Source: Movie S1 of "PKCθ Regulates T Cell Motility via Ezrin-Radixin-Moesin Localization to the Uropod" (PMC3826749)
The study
The authors ask whether the signalling kinase PKCθ has a part in mouse T cell migration downstream of the chemokine receptor CCR7, comparing T cells from wild-type mice and from mice lacking PKCθ in culture, in homing assays and inside lymph nodes.

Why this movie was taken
It is an example of the imaging used to compare the two genotypes within an intact lymph node. Purified T cells were dye-labelled, wild type with CFSE (green) and PKCθ−/− with CMTMR (red), and injected together into a recipient mouse. The dyes label whole cells and do not report PKCθ or signalling. After 12–18 h an inguinal node was removed, kept at 37 °C in oxygenated medium and imaged by 2-photon microscopy in the T cell area, at least 70 µm below the surface. Single panel; z stacks (40–60 µm thick, 3 µm steps) projected into one plane, with a grid overlay. The printed clock runs from 0 to about 18 min 55 s over 40 frames, about 29 s per frame if evenly spaced. Scale bar 20 µm. A 'Time' colour bar is at lower right.

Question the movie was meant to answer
How do wild-type and PKCθ−/− T cells behave within the lymph node, and do their speed or turning differ?

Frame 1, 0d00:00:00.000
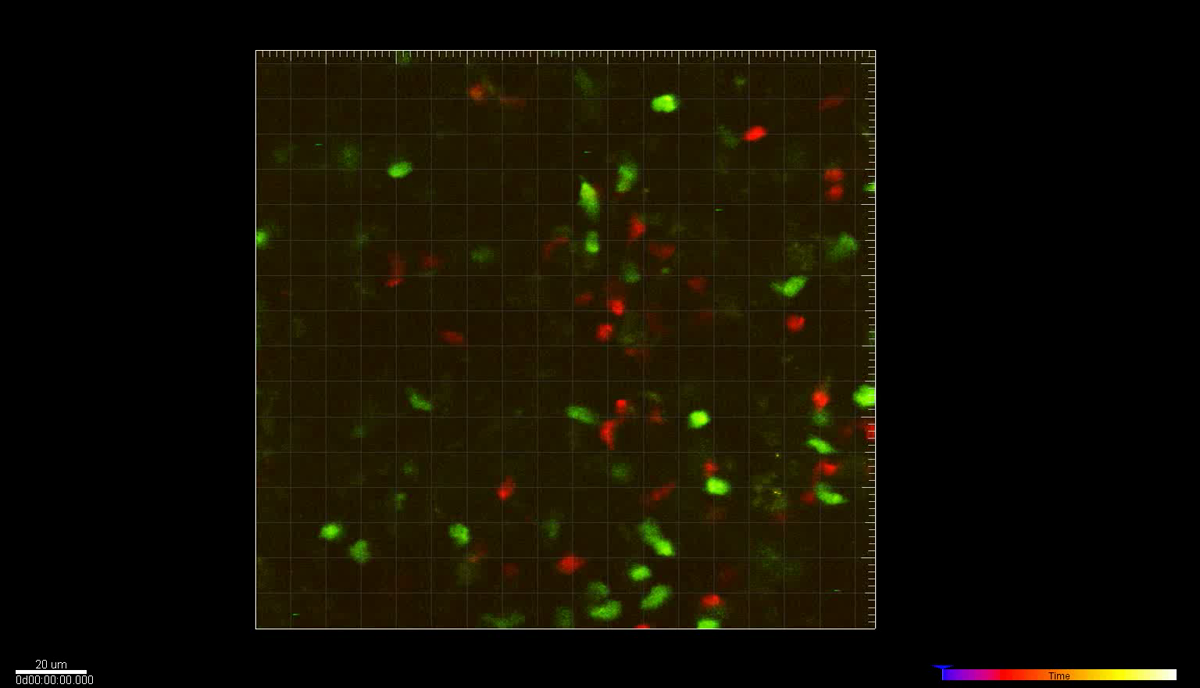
The T cells filmed here have left the blood, probably through high endothelial venules, and settled in the T cell area of a lymph node. From other work, naive T cells there crawl at roughly 10 µm/min along a network of fibroblastic reticular cells. CCL19 and CCL21 acting on CCR7 promote this motility, and frequent turns let each cell scan many dendritic cells. PKCθ is best known downstream of the antigen receptor; the experiment asks whether it also supports CCR7-driven migration, by letting CFSE-labelled wild-type and CMTMR-labelled PKCθ−/− cells share the same tissue. The dark space between them is not empty: unlabelled host lymphocytes and stroma fill it.

At time zero both genotypes are present and intermingled, so losing PKCθ does not abolish entry into the node. Relative homing cannot be judged from this one field without the input ratio. Cells of both genotypes include elongated or bent bodies, about 8–12 µm long, consistent with polarised, crawling lymphocytes, alongside rounder cells that may be pausing, turning or seen end-on. The fainter cells probably lie deeper or hold less dye, and brightness says nothing about PKCθ activity. Speed and turning cannot be read from a still; the next frames must show them.

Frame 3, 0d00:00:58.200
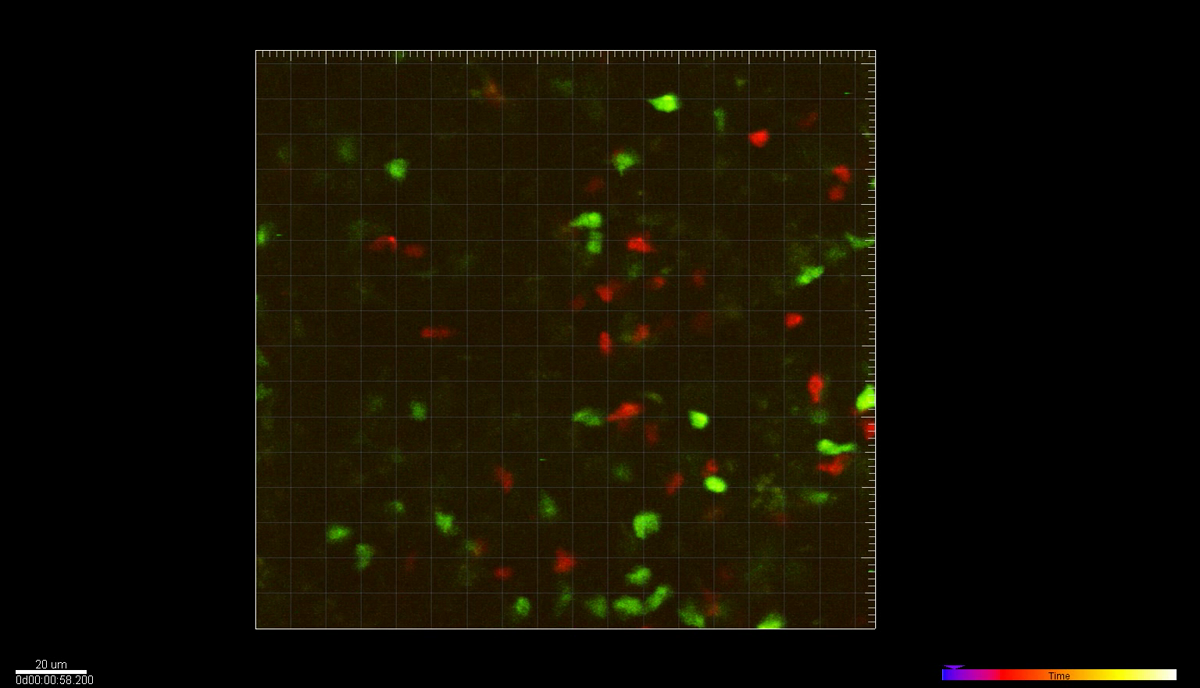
T cells of both genotypes are crawling, each on its own heading, so PKCθ is not required for motility itself. Some wild-type and PKCθ−/− cells each shift about 5–7 µm in under a minute, within the range known for naive T cells in nodes. A mottled, probably autofluorescent host cell stays put, which argues against tissue drift.

Movement is uneven within each genotype: several bright wild-type cells and some PKCθ−/− cells barely move while neighbours advance. Such pauses probably reflect loss of polarity, local crowding or contact with unlabelled cells, though movement in depth is hidden by the projection.

Shape changes suggest actomyosin remodelling. One wild-type cell swings its long axis through nearly a right angle as it moves, probably by forming a new leading edge; another broadens, then draws out a narrow extension, either a protrusion or a trailing uropod. Two intervals cannot show whether speed or turning differs between genotypes.

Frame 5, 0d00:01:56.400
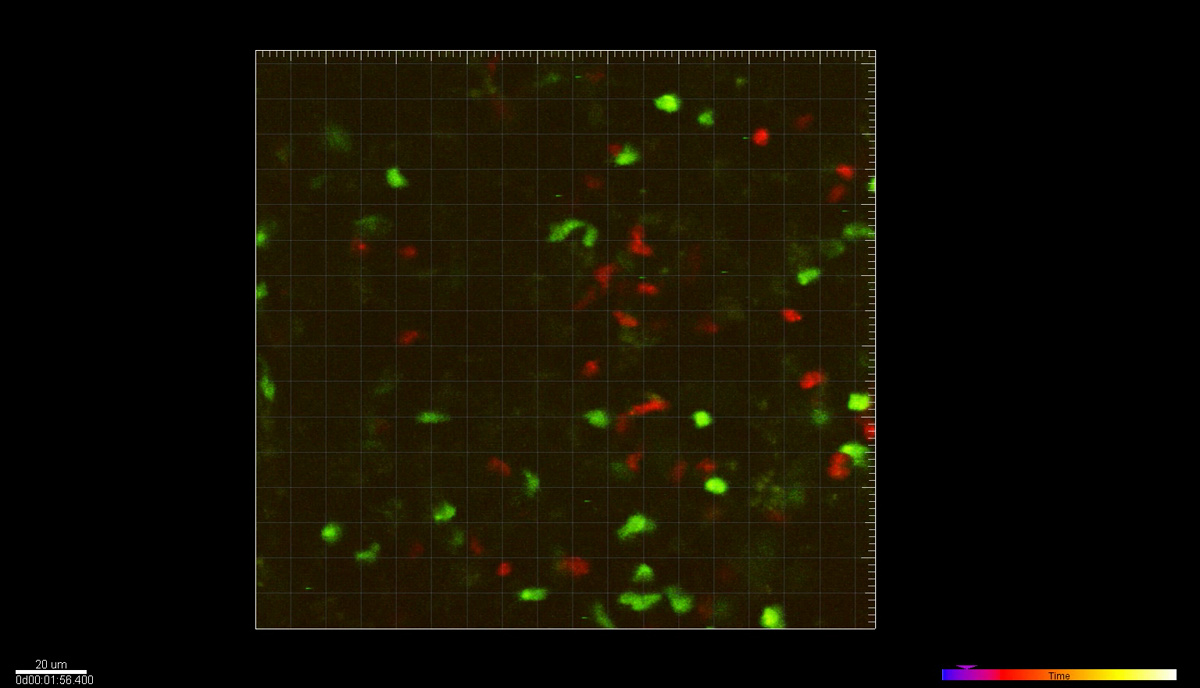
T cells of both genotypes keep crawling, and the gap between movers and stationary cells persists. A PKCθ−/− cell near the centre covers about 8 µm in 58 s, curving as it goes, and a wild-type cell nearer the lower edge travels about as far, so individual mutant cells can match wild-type speed. A few tracks cannot compare populations.

One wild-type cell stretches to roughly 12 µm, then shortens as its trailing end catches up. This fits a front pushed by actin polymerisation and a rear pulled in by myosin contraction. It remains beside a PKCθ−/− neighbour, though the projection cannot prove contact. Another PKCθ−/− cell draws out into a thin, forward-extended shape, so it can still polarise.

Three bright, compact wild-type cells and one compact PKCθ−/− cell have hardly moved. Their arrest has outlasted a brief pause; they may be non-polarised, held by unseen partners or damaged. Wild-type cells can also stall, so immobility alone is not a mutant trait.

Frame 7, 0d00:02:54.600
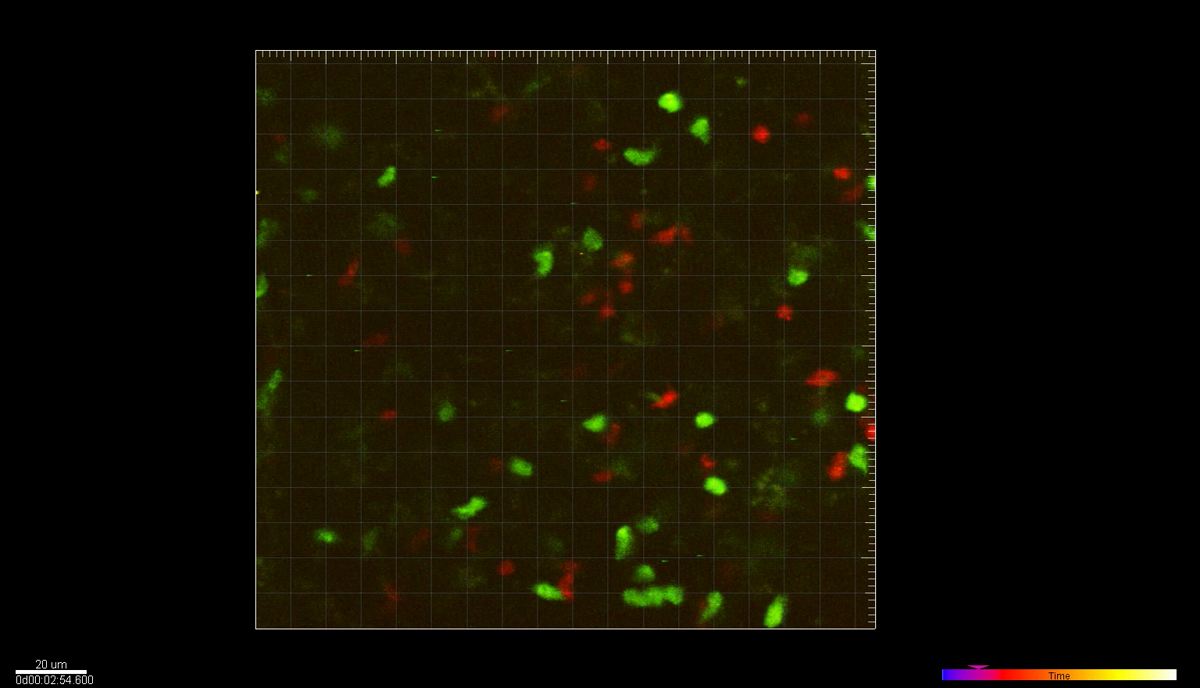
T cells of both genotypes continue their crawl cycle, and a PKCθ−/− cell now shows its contraction phase. The thin, extended mutant cell near the centre shortens because its rear advances about 7 µm while its front gains only about 3 µm, mostly in the first half of the interval. Myosin-driven rear retraction therefore probably works without PKCθ.

A wild-type cell separates from a slower neighbour and crawls about 10 µm. Two PKCθ−/− cells cover roughly 8–9 µm, one turning its long axis sharply, so fast movers still occur in both groups.

A large wild-type shape near the lower edge resolves into two cells. They were probably overlapping, as 29 s is too short for division, so some earlier "stretched" shapes may also have been pairs. Another mutant cell fades almost completely, probably by leaving the imaged depth, a movement that projected tracks would miss. The compact, arrested cells remain in place.

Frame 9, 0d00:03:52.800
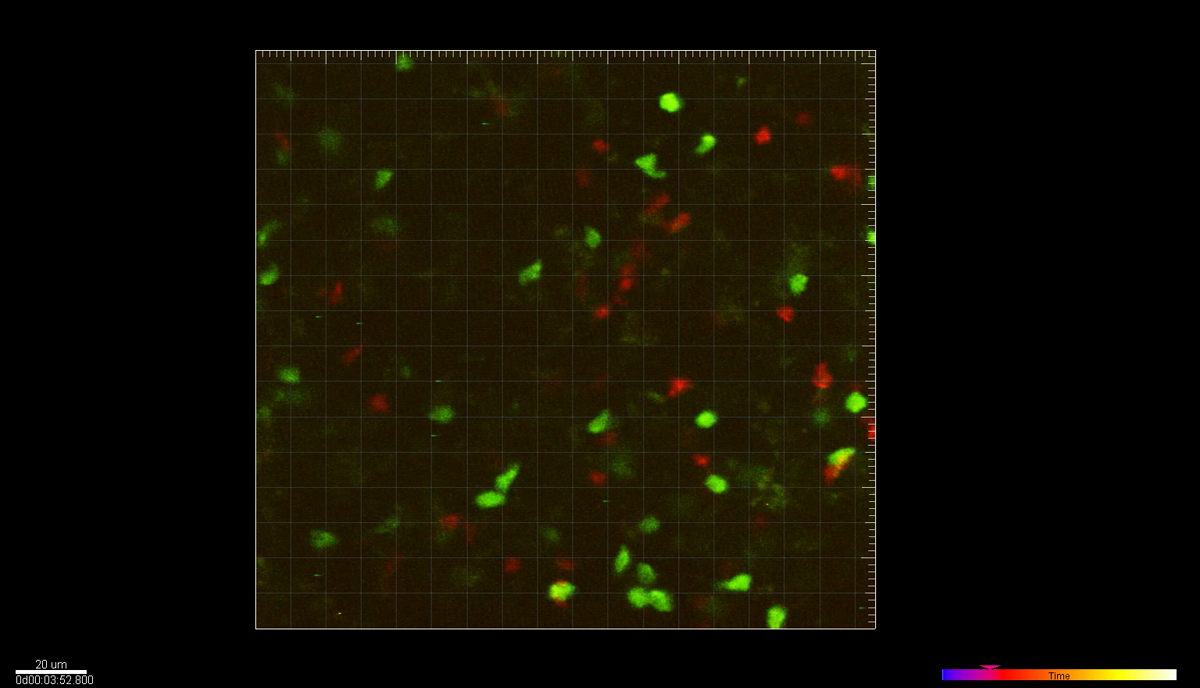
T cells of both genotypes keep crawling, and several paths now converge. Two wild-type cells approach from different directions, each moving about 5–6 µm, and end up side by side. Elsewhere, wild-type and PKCθ−/− cells come to overlap in two pairs, giving mixed dye signal. In a projection this may be one cell passing above another; it does not show contact, fusion or dye exchange.

A wild-type cell near the lower edge shows the crawl cycle in order: in the first half its front extends about 5 µm while the rear barely moves, then the rear catches up. The central PKCθ−/− cell also stretches, then shortens into a broad front with a tapered rear, gaining about 5 µm. Mutant cells thus probably retain coordinated protrusion and contraction; other PKCθ−/− cells travel roughly 7–8 µm.

The compact wild-type cells, and a few PKCθ−/− cells, remain nearly fixed after almost four minutes. Population speed and turning still require tracking.

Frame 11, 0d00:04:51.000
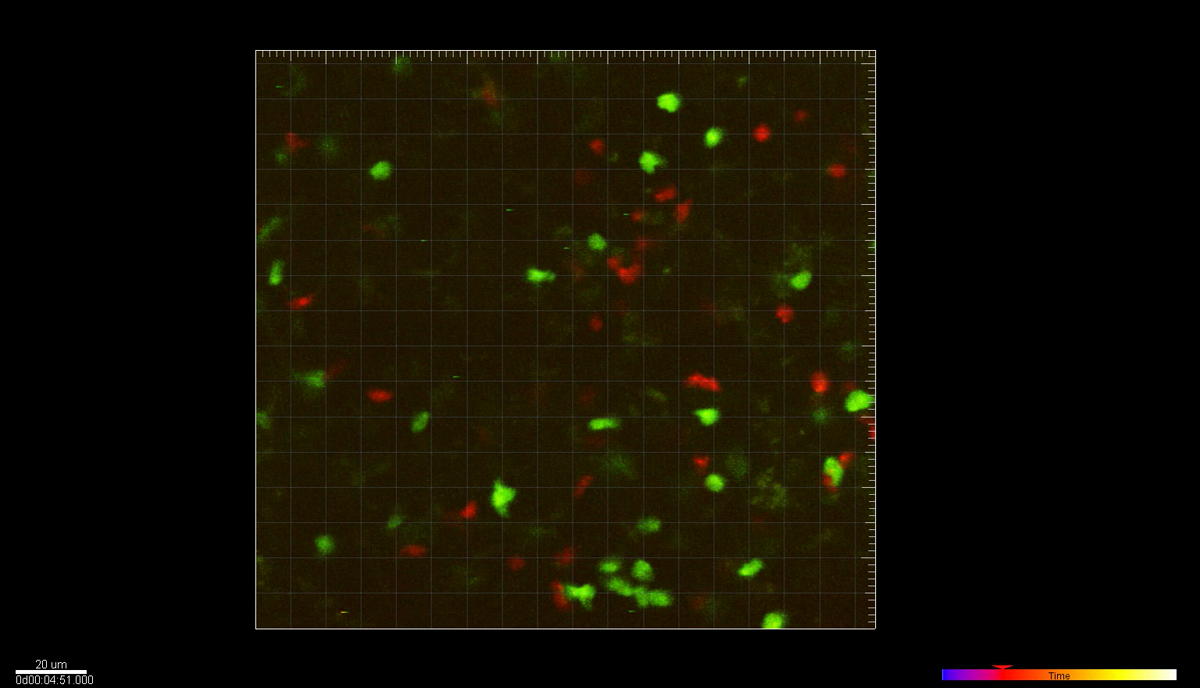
T cells of both genotypes keep crawling, and a mixed pair near the lower edge comes apart. The wild-type cell moves about 6 µm away from its PKCθ−/− neighbour and each keeps its own dye, so that overlap was a crossing or brief contact, not fusion. The other mixed pair still overlaps, and the two converging wild-type cells now merge into one outline, probably stacked in depth.

Reorientation occurs in both groups. The central PKCθ−/− cell lengthens to about 10 µm and swings its long axis while advancing 6–7 µm, faster in the second half. Two wild-type cells rotate their axes with little net movement, perhaps building a new front before setting off. Another PKCθ−/− cell covers about 10 µm at a steady pace, among the faster movements so far.

One arrested wild-type cell becomes pointed without travelling. This suggests that it can still remodel its cortex, making death a less likely explanation for its arrest.

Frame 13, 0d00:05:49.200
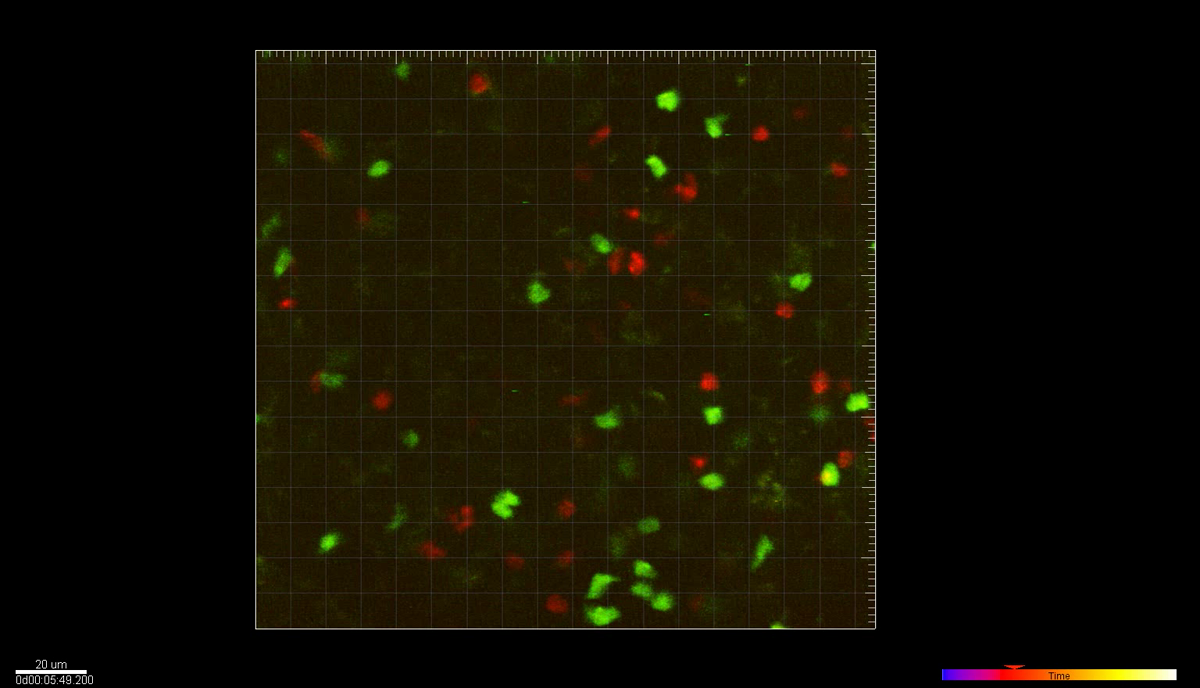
T cells of both genotypes mostly turn and reshape over this minute, and some persistent movers stall. The central PKCθ−/− cell pulls its rear in by roughly 4 µm during the first half while its front gains almost nothing, then stays rounded. Contraction without fresh protrusion probably marks a pause after loss of its leading edge. A wild-type cell makes a comparable break: it swings from sideways to nearly perpendicular, moves about 5 µm along the new heading and shortens. Stop-and-turn behaviour therefore occurs in both genotypes.

In the mixed pair that still overlapped, one mutant draws clear while other mutant signal stays within the wild-type outline. That wild-type cell, stretched and moving earlier, shortens into a compact body and gains only about 2 µm, so a motile cell can take on the compact, stalled form.

Near the lower edge, two wild-type cells briefly join into a curved outline, then come apart; one has travelled about 9 µm, leaving its slower PKCθ−/− neighbour behind. The merged wild-type pair also develops a cleft, supporting overlap of two cells. Another PKCθ−/− cell covers about 8 µm and rounds up.

One bright wild-type cell stretches into an arc and recoils with about 2 µm net gain, so active shape change does not guarantee migration.

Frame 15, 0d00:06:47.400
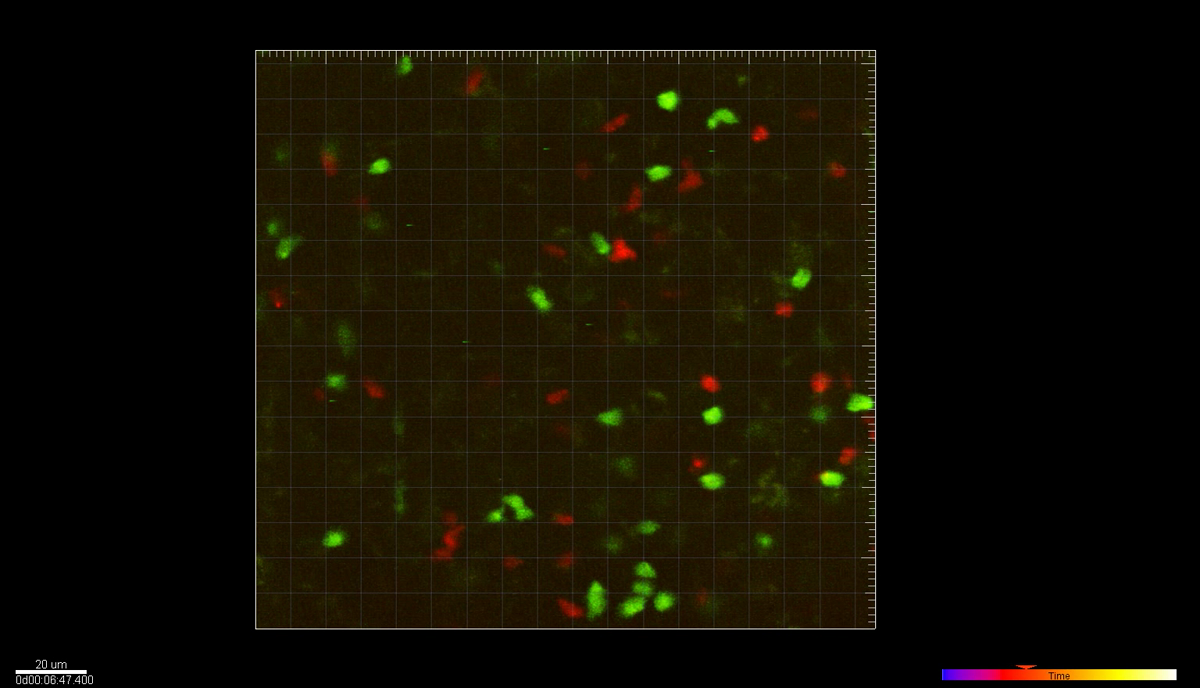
T cells of both genotypes show the same two-step crawl near the lower edge of the field. A wild-type cell's front gains about 6 µm in the first half, stretching it to roughly 12 µm; its rear then closes about 6 µm while the front adds only about 2 µm. A rounded PKCθ−/− cell extends about 4 µm, then shortens as its rear follows, ending close to another wild-type cell. This strengthens the case that protrusion and rear contraction remain coordinated without PKCθ, although the mutant's step is shorter here.

The merged wild-type pair opens into a small body and an arched one, confirming separable cells. Meanwhile, two sets of PKCθ−/− cells converge until their outlines join; projection leaves contact unproven. Two fainter wild-type cells dim further, perhaps by moving out of the imaged depth.

Several compact cells of both genotypes remain arrested after nearly seven minutes, a difference between individuals that genotype alone does not explain.

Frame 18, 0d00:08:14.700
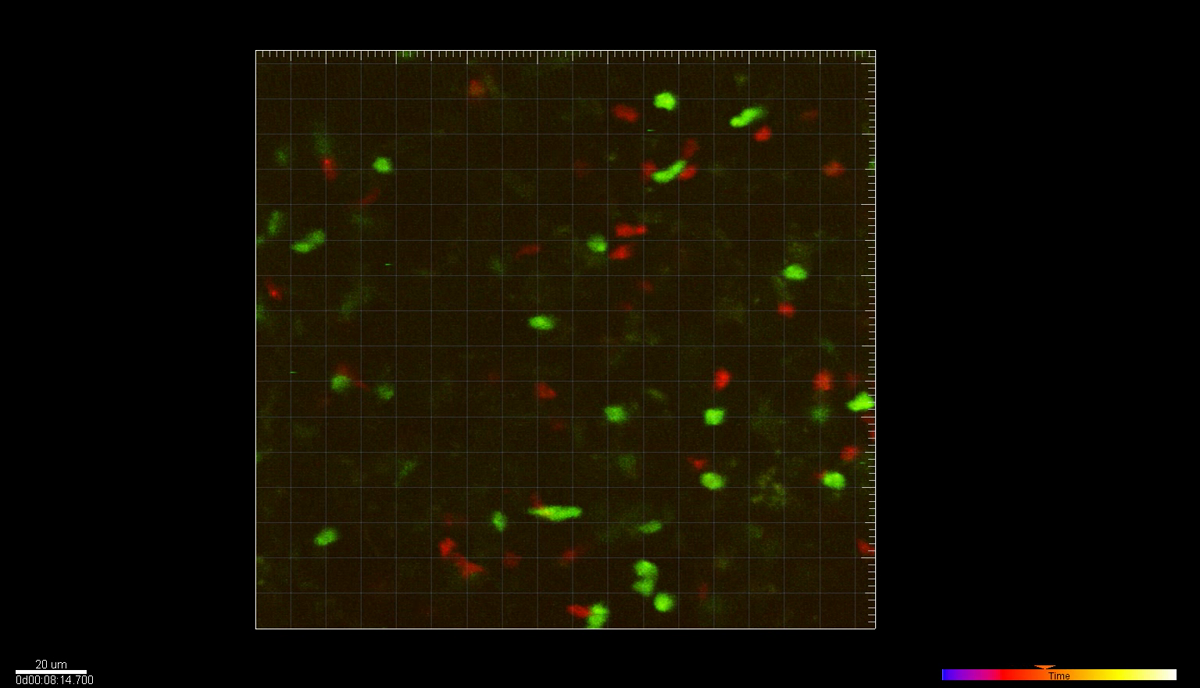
T cells of both genotypes squeeze past one another, and a head-on crossing shows how plastic they are. Near the lower edge, the arched wild-type cell compacts for about half a minute. Its front then advances roughly 13 µm in 58 s while its rear gains only about 5 µm, stretching it to nearly 15 µm. This suggests protrusion outpacing rear contraction, though a hidden second cell could add length. A PKCθ−/− cell travels about 7 µm the opposite way; the mixed signal shifts from the wild-type front to its rear, so they pass without fusing.

One joined PKCθ−/− outline separates into two cells, supporting overlap there too. A compact PKCθ−/− cell extends a protrusion and moves 3–4 µm along it, so compact shape need not mean permanent arrest. The central wild-type cell travels about 6 µm, then slows and swings its axis, probably repolarising. Several compact wild-type cells remain fixed.

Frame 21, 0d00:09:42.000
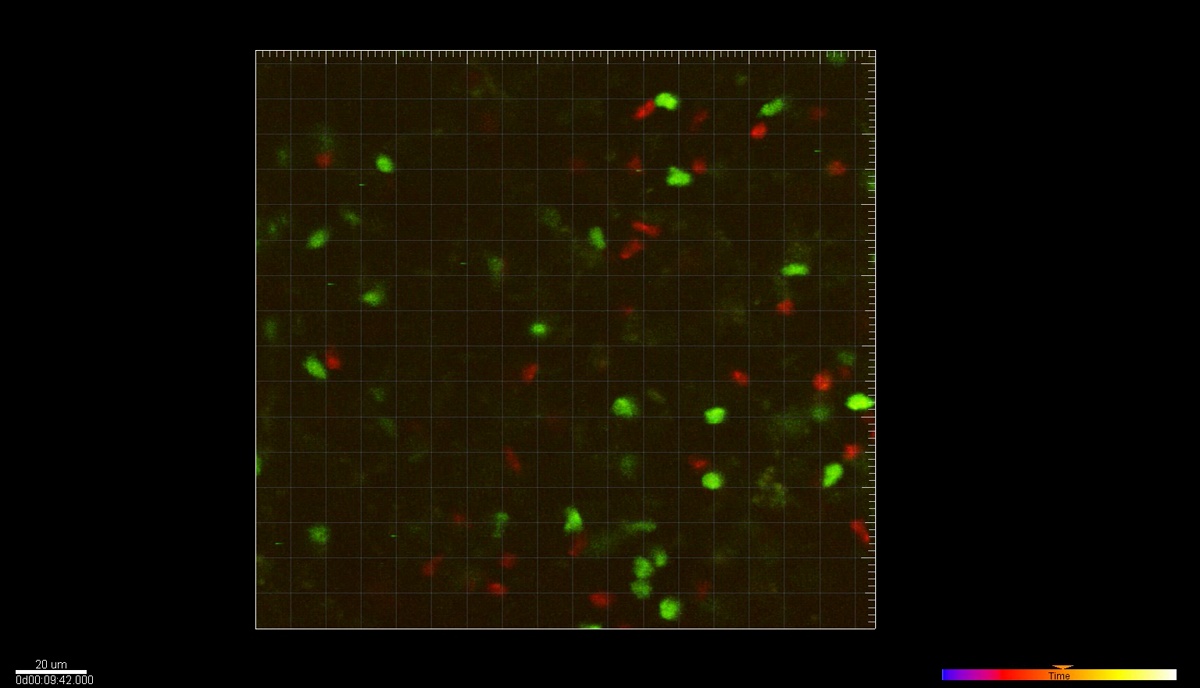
T cells of both genotypes disengage from neighbours and move off, though one mutant does the reverse and joins a stalled cell. The wild-type cell stretched to nearly 15 µm pulls its rear in by about 7 µm in the first 29 s while its front stays put, then rounds up and swings perpendicular with little further travel. No second cell emerges, which favours one very deformable cell over a hidden pair. Contraction catching up with protrusion, then loss of the old leading edge, probably explains the turn.

The PKCθ−/− cell it crossed keeps going, thin and elongated, covering about 14 µm in 87 s and speeding up as it clears the wild-type cell: roughly 9–10 µm/min, typical of naive T cells. Another joined PKCθ−/− outline splits into two cells, which diverge by about 7 and 10 µm.

A wild-type cell draws away from a mutant it overlapped, moving about 8 µm, mostly later in the interval. Elsewhere a PKCθ−/− cell crawls about 4–5 µm until its tip reaches a compact, arrested wild-type cell; the outlines meet, though touching in depth is unproven. Several compact wild-type cells remain arrested, so individual variation still dominates; population speeds need tracking.

